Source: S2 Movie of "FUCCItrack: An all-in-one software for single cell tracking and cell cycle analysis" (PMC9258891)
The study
The authors present a MATLAB program that segments and tracks single cells carrying a two-colour cell cycle reporter, and use it to measure cell cycle timing, migration and shape in human breast cancer cells growing on a glass-bottom plate.

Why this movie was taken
It is an example of a movie exported by the software, with the view cropped and kept centred on one tracked cell, so the cell's own travel is not seen as movement across the frame and the surroundings shift instead. The cells are MDA-MB-231 expressing FUCCI2 (MDA-FUCCI2); no drug treatment is mentioned. Red is mCherry-hCdt1, a nuclear reporter of G1; green is mVenus-hGeminin, a nuclear reporter of S/G2/M. The grey layer is probably phase contrast (not stated for this movie). Single panel, 2D epifluorescence, 10x objective, one image every 30 min; the printed clock runs from 0 to 37.5 h. Scale bar 25 µm. Other cells may enter the view.

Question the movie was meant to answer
How do the reporter colours, the shape and the state of one tracked cell change over the filmed period?

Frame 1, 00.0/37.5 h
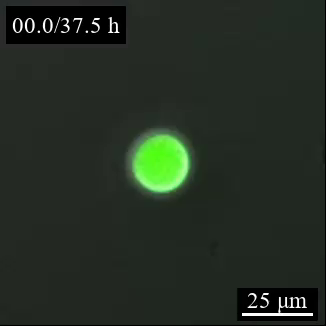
This MDA-MB-231 breast cancer cell reports its cell cycle position through two proteins that are destroyed at opposite times. From work on FUCCI, SCF-Skp2 removes mCherry-hCdt1 once S phase begins, so it builds up in G1, while APC/C removes mVenus-hGeminin from late mitosis through G1, so it accumulates from S phase until chromosomes separate. Both tags are normally held in the nucleus, and an interphase cell of this line is usually spread and elongated as it crawls on the glass. Following one cell every 30 minutes should show how reporter switching lines up with changes in shape and any division.

The cell is now most likely in mitosis, before APC/C has begun clearing geminin. It is a smooth sphere about 20 µm across with no visible protrusions, and strong hGeminin signal fills nearly the whole cell body instead of a smaller nucleus, as expected once the nuclear envelope has broken down and the reporter mixes with cytoplasm. hCdt1 is at most a weak, diffuse signal through the same body, which could be residual reporter or overlap from the very bright geminin layer. Chromosomes are unlabelled, so the mitotic stage cannot be read, and a poorly attached G2 cell could also be round, although a distinct nucleus would then be expected. Division within the next few frames would settle this.

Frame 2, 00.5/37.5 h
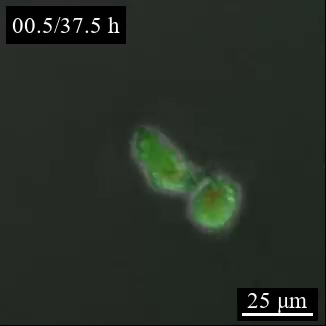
The cell has divided within this half hour, which confirms that the rounded cell at 0 h was in mitosis. Two daughters now lie side by side, joined at a narrow contact that could still hold a cytokinetic bridge, though abscission can't be judged at this resolution.

Geminin signal is much weaker in both daughters. Splitting the cytoplasm halves the amount per cell but not the concentration, so the drop points to APC/C-driven destruction. Flattening alone would not explain it, because the daughter that is still round has dimmed too. The remaining geminin is still spread through the cell bodies, so clearance is incomplete.

A faint, compact hCdt1 patch has appeared in each daughter, probably protein collecting in the re-forming nucleus as G1 begins. The daughter kept in view has already elongated while its sister remains round, so the two are probably re-attaching and losing mitotic cortical tension at different rates.

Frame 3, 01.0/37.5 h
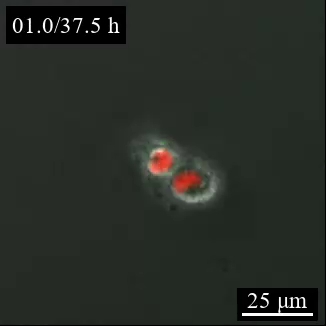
Both daughters are now in early G1. APC/C has probably finished destroying geminin: its signal, which filled both cell bodies half an hour ago, is nearly gone, with only faint traces left at the edges. This confirms that the earlier dimming was active clearance.

hCdt1 now marks a sharply bounded nucleus roughly 7–11 µm across in each daughter, so the nuclear envelopes have probably re-formed and resumed import. Import would concentrate any inherited reporter quickly, while new protein escapes Skp2, which APC/C-Cdh1 is known to remove in G1 (PMC2708142). The frames can't separate these contributions, but the cell-free background stays the same in both layers, so a change of display scale is an unlikely cause of the jump.

The daughters have drawn together, their nuclei about 12 µm apart on the sides facing each other. A retained bridge or re-spreading could bring them close, but no bridge is resolved. The tracked daughter has begun to spread a thin, granular skirt around a still raised, bright-rimmed centre holding its nucleus, while its sister keeps a larger, thick bright rim and lags in spreading.

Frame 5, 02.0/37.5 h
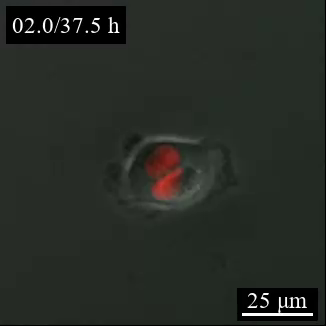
Both daughters are re-spreading in early G1. The pair first became more compact, with thin lamellae reaching beyond it, and then flattened into a broad shared outline about 35-40 µm across. The sister's bright, thick rim has faded, so it has largely caught up. New adhesions and actin-driven protrusion probably pull the cells flat as mitotic cortical tension falls.

The tracked daughter's nucleus has widened from about 9 to 12 µm, probably through import-driven growth, decondensation and flattening. Its hCdt1 is dimmer, but geminin remains essentially absent, so spreading the reporter over a wider, perhaps thinner nucleus is likelier than S-phase destruction.

The nuclei now sit about 9 µm apart, with flattened sides facing each other and the sister's nucleus wedge-shaped. I can't resolve a cell boundary between them: tightly apposed or overlapping daughters could look like this, but so could furrow regression into one binucleate cell. Later separation would rule regression out.

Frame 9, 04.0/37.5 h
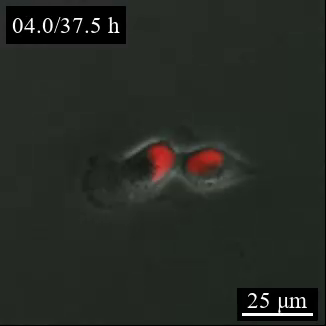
The daughters are beginning to pull apart as each polarises away from the other. Their nuclei swung into line with the pair's long axis, mostly in the first half hour, and then moved from about 9 to 15 µm apart. The pair has stretched to about 60 µm: the tracked daughter pushes out a broad lamella, its sister tapers to a point, and a waist has deepened between them. Opposed actin-driven protrusion and traction probably drive this. Furrow regression is now less likely, but they remain joined by cytoplasm or tight contact, so abscission is still unproven.

The tracked nucleus sits toward the sister, behind its lamella, and has become crescent-shaped with its hollow facing the lamella. The centrosome and packed organelles may be indenting it, though neither is labelled.

Its hCdt1 has recovered while geminin stays absent, supporting continued G1 and arguing against the earlier dimming being S-phase destruction. Between 2.5 and 4 h the summed nuclear signal rises by about a third while the projected nuclear area hardly changes, so the reporter is probably accumulating and narrowing alone does not explain the recovery.

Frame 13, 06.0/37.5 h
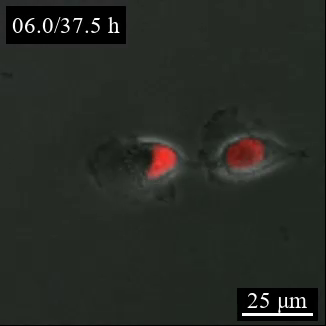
The daughters have separated into two cell bodies, effectively ruling out furrow regression, but not in one smooth movement. The nuclei first moved on to about 19 µm apart by 4.5 h, even as the waist filled in, and by 5 h they had come back to about 13 µm and the sister's outer point had pulled back to a blunt edge. The waist then re-formed, and most of the separation came in the last half hour, to about 29 µm. Sudden release of a shared adhesion or bridge would fit. A faint thin strand still spans the gap, either a retraction fibre or a bridge remnant, so abscission remains unproven.

The tracked cell keeps its polarity, with a broad lamella facing away from its sister and its crescent nucleus at the rear. The sister is less settled: it now fans out a lamella on its near side and tapers away at the far end.

Both remain in G1, with hCdt1 high and no clear geminin. The tracked nucleus's summed hCdt1 rises by about a quarter with little change in its area, so the reporter is probably still accumulating. The sister's signal was bright while its nucleus was indented and dims as it rounds out and widens, with little loss of summed signal, so nuclear geometry probably explains most of that change better than hCdt1 destruction.

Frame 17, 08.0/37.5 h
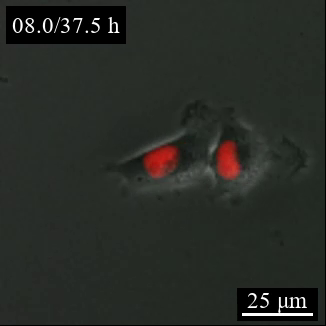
The daughters separate further, then meet again as both reverse polarity. Their nuclei reach about 34 µm apart by 6.5–7 h, with only a fine link at 6.5 h and no clear strand at 7 h, so abscission has probably finished. They then close to about 24 µm and press together along a distinct border, as two cells in contact would.

The tracked cell's outer lamella shrinks first. The cell then elongates, and by 8 h it has a narrow tail away from its sister and a broad, ruffled front toward her. The sister turns her lamella outward, so the tracked cell now appears to follow her. Rac and Rho activity probably swapped ends, though chance re-contact is possible.

The sister's nuclear hollow moves to her new front, supporting indentation by the centrosome and organelles, while the tracked nucleus loses its crescent. hCdt1 stays high without geminin, so both remain in G1. The sister's signal brightens again as her nucleus re-indents, supporting geometry over hCdt1 destruction.

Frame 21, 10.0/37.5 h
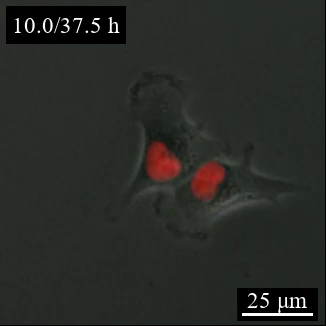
Contact with the sister now redirects the tracked cell instead of leading to following. Its sister-facing front spreads along the shared border by 8.5 h, then narrows into a long, ruffled lamella pointing away from the contact by 10 h, so the pursuit I suggested at 8 h was brief. Local Rac suppression at the contact, as in contact inhibition of locomotion, could steer it, though spontaneous turning would look similar. The cells don't disperse: their nuclei close from about 24 to 17 µm.

The sister repolarises too. From 9 h she pushes out a ruffled lamella beside the tracked cell, while her old outer front tapers to a tail.

The tracked nucleus regains a hollow, facing dark, granular cytoplasm behind its new lamella. The sister's hollow still faces her former front, so organelle position probably lags protrusion and isn't a reliable marker of the front.

Both remain in G1, with hCdt1 high and geminin absent. The sister's signal dims as her nucleus rounds at 9.5 h and partly recovers as it re-indents, again favouring geometry.

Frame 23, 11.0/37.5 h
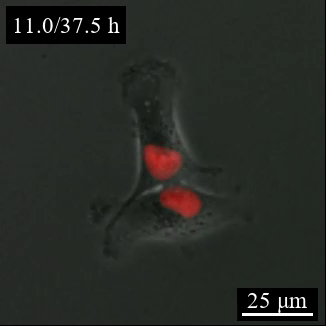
The sisters have settled into a back-to-back arrangement, each with its front facing away from the other. The tracked cell keeps its ruffled lamella and lengthens: its leading edge moves from about 32 to 38 µm ahead of the nucleus in the first half hour, then holds. The sister pulls in her old outer tail, mostly by 10.5 h, and swings behind the tracked cell as she fans out a lamella on her far side. The nuclei stay about 16 µm apart, but bright edges now flank a narrower contact. Protrusion away from the contact fits inhibition at the shared border better than chance turning, though it doesn't prove it. A thin strand trailing from the tracked cell's rear is probably a still-adherent tail.

The sister's nuclear hollow and granular cytoplasm now face her new lamella, supporting the idea that organelles follow protrusion with a lag. The tracked nucleus's hollow also turns more squarely toward its front.

hCdt1 stays high without geminin, so both remain in G1 about 10.5 h after division.

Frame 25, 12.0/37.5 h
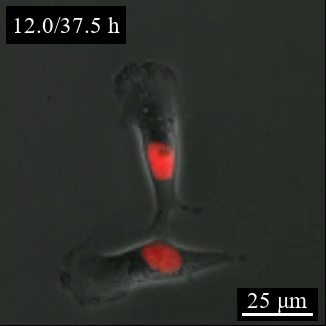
The tracked cell now pulls away from its sister by moving forward. Judged against a speck on the glass, it travels about 15 µm in the hour, and its ruffled front advances with it. The nuclei separate from about 16 to 23 to 34 µm. The tracked cell's rear draws out into a narrow tail still attached to the sister, whose edge is peaked at that point, so the attachment probably bears tension from front traction and rear contraction.

The sister's far-side front does not last. By 11.5 h that edge is concave and a ruffled lamella fills one end, with a tail at the other, so she crawls roughly across the tracked cell's path. The back-to-back arrangement was therefore brief, though both still protrude away from the contact.

The tracked nucleus narrows across the cell axis from about 13 to 9 µm as its cell body slims. Its mean hCdt1 brightens by roughly half, more than the loss of projected area explains, and the summed signal rises by about a fifth to a quarter, so both narrowing and continued accumulation probably contribute, although focus could add a little. The sister's nucleus dims slightly at 11.5 h as it widens and recovers by 12 h. With no geminin, both remain in G1.

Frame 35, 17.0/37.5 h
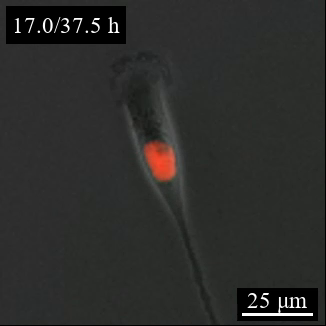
The tracked cell is now leaving G1, about 16.5 h after division. mVenus-hGeminin is barely detectable in the nucleus at 16 h but clear by 17 h, overlapping hCdt1 that remains high. The surrounding signal doesn't rise with it, so a display change is unlikely. APC/C-Cdh1 has probably been switched off, as known at G1/S, while Skp2-driven hCdt1 destruction has yet to lower that reporter visibly. The overlap marks G1/S or early S, but DNA synthesis itself isn't reported.

The cell keeps one polarity throughout: a ruffled front about 30 µm ahead of the nucleus, with granular cytoplasm and the nuclear hollow facing it. The sister's nucleus lies about 50 µm away at 13 h and is out of view by 13.5 h. The tail thins, straightens and reaches at least 50 µm behind the nucleus, suggesting that the front advances faster than rear adhesions release. Its end is out of view, so continued attachment to the sister is uncertain.

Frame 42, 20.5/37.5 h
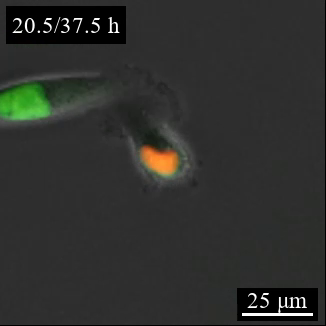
The tracked cell has moved further into the G1/S transition, probably into early S phase. Nuclear geminin rises steadily over these 3.5 h while hCdt1 stays high, so APC/C-Cdh1 is evidently off, but Skp2-driven hCdt1 destruction still isn't visible. Synthesis or slow clearance could be keeping hCdt1 up.

Rear adhesions finally release. A free tail end appears about 25 µm behind the nucleus at 18 h, so any attachment to the sister is gone, and the tail is absorbed by 19 h. The cell then loses its single axis: a side lamella competes with the original front, narrows to a tail by 20 h and is withdrawn by 20.5 h, as if one protrusion won out.

A neighbour with strong geminin and no evident hCdt1, hence in S/G2, advances lamella first from ahead, and the two fronts meet or overlap by 20.5 h. It is probably not the sister, who was left behind, though this can't be excluded. The compact tracked cell's nucleus is again indented toward its front.

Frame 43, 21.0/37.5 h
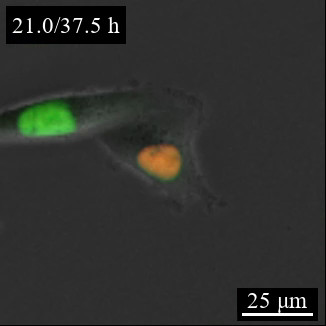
The tracked cell spreads and flattens abruptly after meeting its neighbour, and starts protruding on the side away from her. Its thick, bright rim thins into a broad, faint sheet, and the blunt rear puts out two small ruffled lobes, the longer reaching about 20 µm past the nucleus. The front also widens along the neighbour's flank, where the two cells overlap or press together. Contact inhibition of locomotion probably shifts Rac activity toward the free edge, but the cell hasn't committed to leaving, and ordinary re-spreading after tail release could look similar. The neighbour keeps advancing, her nucleus closing from about 53 to 43 µm.

The tracked nucleus loses its hollow and widens from about 13 to 15 µm, as expected if cell spreading flattens it. hCdt1 and geminin dim together, which suits geometry better than Skp2-driven destruction, since that would remove hCdt1 alone. Both reporters remain present, so the cell is probably still at G1/S or in early S.

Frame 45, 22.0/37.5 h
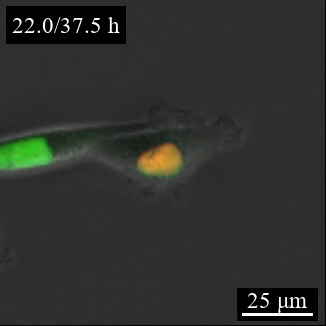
The tracked cell moves deeper into the G1/S overlap while reorganising its protrusions against its neighbour. Nuclear geminin rises relative to hCdt1 over the hour. Because nuclear flattening should dim both reporters together, this shift fits continued geminin accumulation with APC/C-Cdh1 off. hCdt1 shows no clear fall, so Skp2-driven destruction still isn't evident.

The cell doesn't commit to the rear lobes I described at 21 h. They persist at 21.5 h, but by 22 h the long one is gone and only short ones remain. Instead, a ruffled protrusion at the front corner farthest from the neighbour extends to about 30 µm from the nucleus, probably as competing Rac-driven edges draw on shared actin and membrane. Overlap with the neighbour's lamella makes its ownership uncertain.

A sharper border now runs between the two cells, so they probably lie flank to flank. The neighbour's nucleus stops closing in, and the separation grows from about 43 to 48 µm. The tracked nucleus becomes indented again, facing the granular cytoplasm beside that border.

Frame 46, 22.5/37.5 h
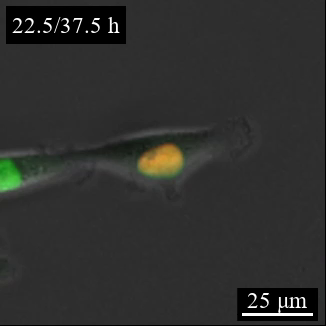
The neighbour withdraws from the tracked cell's flank, turning their flank-to-flank overlap into a narrow end-to-end contact. Her lamella and the ruffles midway along that flank are gone, leaving the tracked cell with a smooth, continuous edge. The near edge of her nucleus retreats from about 38 to 49 µm from the tracked nucleus; judged against debris on the glass, the tracked nucleus shifts by only about 5 µm, mostly sideways, so most of the parting is probably her own retreat. Contact inhibition of locomotion, with Rac lowered and contractility raised at the border, would fit, though spontaneous retraction is possible. Small ruffles beside the neck suggest that protrusion there hasn't stopped entirely.

The ruffled protrusion whose ownership I doubted at 22 h stays behind, so it belongs to the tracked cell. It now reaches about 35 µm from the nucleus, away from the contact, while only a short side lobe remains, so this front is probably winning.

Geminin edges up relative to hCdt1, which still shows no clear fall, so the G1/S overlap continues.

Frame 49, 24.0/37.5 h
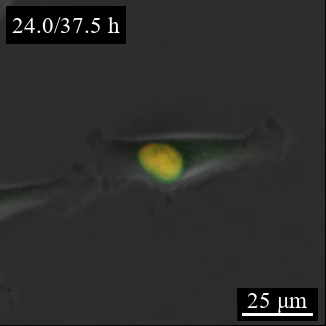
The tracked cell breaks from its neighbour, recoils, then meets her again while still extending its opposite front. By 23 h a gap of about 8 µm separates them: the tracked cell's neck has shrunk to a short spike and its body is compact and bright-rimmed, as if tension across the contact was released. Ruffling then appears beside the nucleus. By 23.5 h both cells have ruffled lamellae in the gap, and these still touch or overlap at 24 h, so any contact inhibition here is brief or incomplete.

The far front dips to about 30 µm from the nucleus, then advances to about 42 µm. It has outlasted the side lobe, but the cell is now bipolar, so calling it the winning front at 22.5 h was premature. Rac is probably active at both ends.

Geminin rises further relative to hCdt1, which looks slightly dimmer. That could be the start of Skp2-driven destruction, but re-spreading could also dim it, so the cell is still at G1/S or in early S.

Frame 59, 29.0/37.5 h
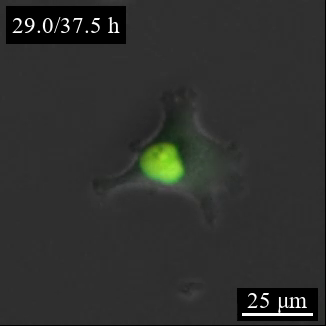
The tracked cell is progressing into S phase. hCdt1 now clearly falls while geminin brightens, turning the near-equal overlap at 24 h into a geminin-dominated nucleus. The summed hCdt1 signal stays level until about 26 h and then declines steadily, by about a quarter by 29 h, while summed geminin rises throughout; the slight dimming I noted at 24 h was therefore mostly re-spreading. Nuclear geometry would move both reporters the same way, so the opposite changes point to Skp2-driven hCdt1 destruction with APC/C-Cdh1 off. hCdt1 is still plain at 29 h, so destruction is slow or partly offset by synthesis. DNA replication itself remains unseen.

The neighbour contact thins by 25 h and parts by 25.5 h, and she is out of view by 26 h. At 26 h the tracked cell's rear abruptly collapses: its long body pulls into a compact, bright-rimmed mound close behind a spreading front, and the smaller, rounder nucleus briefly brightens in both reporters, as thickening would do. Release of rear adhesions under tension probably causes this. The cell then re-spreads as a broad fan with a thin tail, its nucleus indented toward the fan. Without visible contact, that front splits into two lobes by 28 h. By 29 h the cell has several arms with arched edges between them, and the former tail has thickened and splayed at its tip. Competing Rac-driven protrusions pulling on separate adhesions probably explain this.

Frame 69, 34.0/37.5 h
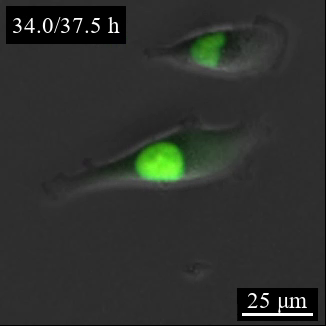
The tracked cell has moved deeper into S phase, or possibly G2. hCdt1 keeps fading, its summed signal dropping by about a quarter, until bright geminin dominates and only a weak nuclear hCdt1 signal remains; Skp2-driven destruction has evidently outpaced synthesis, though slowly. FUCCI2 can't place the S/G2 boundary. The nucleus widens from about 14 to 16 µm, through growth, flattening or both.

A newcomer's lamella meets the tip of one arm by 31.5 h. By 32.5 h that arm has collapsed to a short stub, and the cell becomes a spindle reaching about 85 µm. Contact inhibition could have triggered this, though competition between arms is possible. The spindle's narrow end keeps a ruffled tip, and the nucleus shifts only several micrometres, so opposed traction probably holds it nearly in place.

The newcomer crawls on, her indented nucleus facing her front. Her hCdt1 falls while her geminin rises, so she too is progressing through S phase, and faster than the tracked cell. Her remaining hCdt1 makes her unlikely to be the earlier neighbour; she could be the sister, but nothing proves it.

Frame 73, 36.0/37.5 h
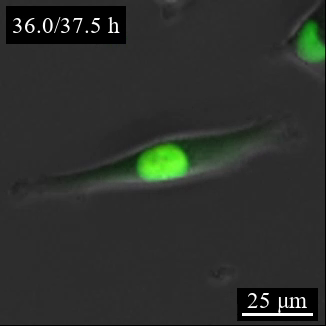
The tracked cell remains in S or G2 and stretches further while beginning to move toward its narrow end. Nuclear geminin stays very bright and the weak hCdt1 signal falls only slightly, so APC/C remains off toward geminin and a little hCdt1 probably persists. The sharply bounded nucleus and lack of rounding show that mitosis hasn't begun. Darker patches inside the nucleus are probably nucleoli.

The spindle lengthens from about 85 to 105 µm. Judged against the speck on the glass, its narrow tip advances about 20 µm, while its opposite end stays nearly in place. The nucleus follows by about 9 µm, mostly in the last half hour, so the near-balanced traction I suggested at 34 h is giving way. Rac-driven protrusion at the narrow tip probably pulls against rear adhesions that haven't released. The broad end slims, its side stub disappears, and the nucleus lengthens slightly along the axis, as expected under tension and lateral squeezing.

The newcomer crawls away at roughly 14 µm/h and loses her residual hCdt1, supporting further progress through S phase.

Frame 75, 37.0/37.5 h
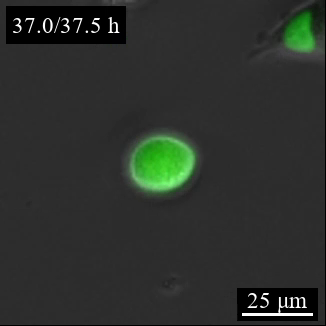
The tracked cell has entered mitosis, completing nearly a full cycle since the division that produced it. It is still a long spindle with a sharply bounded nucleus at 36.5 h, but by 37 h it is a smooth, slightly oval body about 20-23 µm across, with geminin filling it from edge to edge. CDK1-cyclin B probably drives adhesion disassembly, RhoA-myosin cortical rounding and nuclear envelope breakdown. Geminin is less bright at each point, but its signal summed over the cell doesn't fall, so it has been diluted into cytoplasm and APC/C has probably not begun destroying it. A detaching, dying cell could also round, but no blebbing or fragmentation is seen.

Rounding is asymmetric: judged against the speck, the body shifts about 20 µm in the last half hour toward the end nearer the newcomer, probably because adhesions at the other end released first.

Counted from the previous division, geminin becomes clear at about 16 h and the cell rounds into mitosis at about 36-36.5 h, leaving roughly 20 h between geminin's rise and mitosis. Chromosomes are unlabelled, so the mitotic stage remains unknown.

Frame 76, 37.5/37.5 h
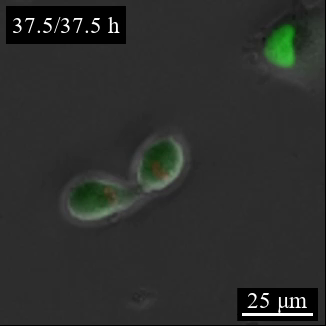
The tracked cell has divided, completing the cycle filmed from its own birth and ruling out the dying-cell alternative I raised at 37 h. Two elongated daughters lie end to end, joined by a narrow neck that is probably an intercellular bridge, although abscission can't be judged. Against the speck, they straddle the site where the mother had rounded, as expected if anaphase and the actomyosin furrow split her in place.

Geminin is much dimmer in both daughters but still fills their cell bodies, with roughly three quarters of the summed signal gone within the half hour. The newcomer's nucleus stays bright, so this isn't a display change; APC/C-driven destruction is well under way but incomplete. A small, faint hCdt1 band has appeared in each daughter, clearly on the neck side of one and only slightly so in the other, probably marking a compact, re-forming nucleus as G1 begins. This repeats the pattern seen at 0.5 h.

Division to division took about 37 h: roughly 16 h until geminin's rise, about 20 h from then to mitotic rounding, and no more than about an hour from rounding to division.

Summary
FUCCI2 reads out two opposed destruction systems: from other work, SCF-Skp2 removes hCdt1 after S phase begins, and APC/C removes geminin from late mitosis through G1. The rounded, geminin-filled mother at 0 h divided by 0.5 h. Geminin was nearly gone by 1 h, while hCdt1 filled both daughter nuclei. The daughters re-spread, and by 6 h were separate cell bodies. They met again and repolarised before parting after 12 h, while summed nuclear hCdt1 in the tracked cell roughly doubled through G1. The tracked cell then crawled with one ruffled front and a long tail, which was released at 18-19 h. Geminin appeared at about 16 h and hCdt1 persisted beside it, falling clearly only after about 26 h, consistent with G1/S and then S phase. An intermittent neighbour contact at 20.5-25 h accompanied competing fronts, probably driven by local Rac and contractility; soon after it parted, the cell's rear collapsed at 26 h and the cell re-spread as a fan. By 34 h the cell was a geminin-bright spindle. It rounded by 37 h without losing geminin and divided by 37.5 h, when about three quarters of the geminin signal was gone and faint hCdt1 had returned.

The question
The movie answers this clearly for reporter order and outward state, but only partly for exact phase. The tracked cell goes from geminin throughout a round mitotic body (0 h), to nuclear hCdt1 alone (1 to about 15.5 h), to both reporters, with geminin overtaking hCdt1 near 25 h, to bright geminin with a weak hCdt1 residue (34-36.5 h). It then rounds again (37 h) and divides (37.5 h). Between divisions it is flat or elongated, and changes among a broad fan, a tailed crawler, a multi-armed form and a long spindle. Division to division takes about 37 h. DNA replication, the S/G2 boundary and mitotic stages are not reported, and one cell cannot show whether shape depends on cycle phase.

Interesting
1. hCdt1 stays high for roughly 10 h after geminin appears. Cells carrying both FUCCI reporters are usually read as early S phase (PMC7705701), but this overlap is too long to date S entry. Skp2-driven destruction may start late, S phase may start late, or synthesis may offset loss. Another filmed cell from the same study also shows geminin rising about 6 h before hCdt1 drops, and then loses hCdt1 completely, so the overlap recurs but its length and the residue vary. PCNA imaging would time replication onset, and blocking synthesis would test reporter stability.

2. The nucleus repeatedly hollows toward granular cytoplasm, and hCdt1 brightness often varies with nuclear shape on top of its slow accumulation. Centrosome and organelles probably indent it, and thickness then alters projected signal. When the cell flattened at 21 h, both reporters dimmed together while their summed signals barely changed, which supports the thickness idea. Labelled centrosomes and Golgi, with confocal measurement of total nuclear reporter, would test both ideas.

3. At 37.5 h the faint hCdt1 patches lie toward the neck, clearly in one daughter and slightly in the other, while geminin still fills both cell bodies. Re-forming nuclei may have moved back from the spindle poles and begun importing or retaining hCdt1 before geminin is cleared. The mechanism is speculative. Imaging histone, lamin and tubulin every minute would test it.

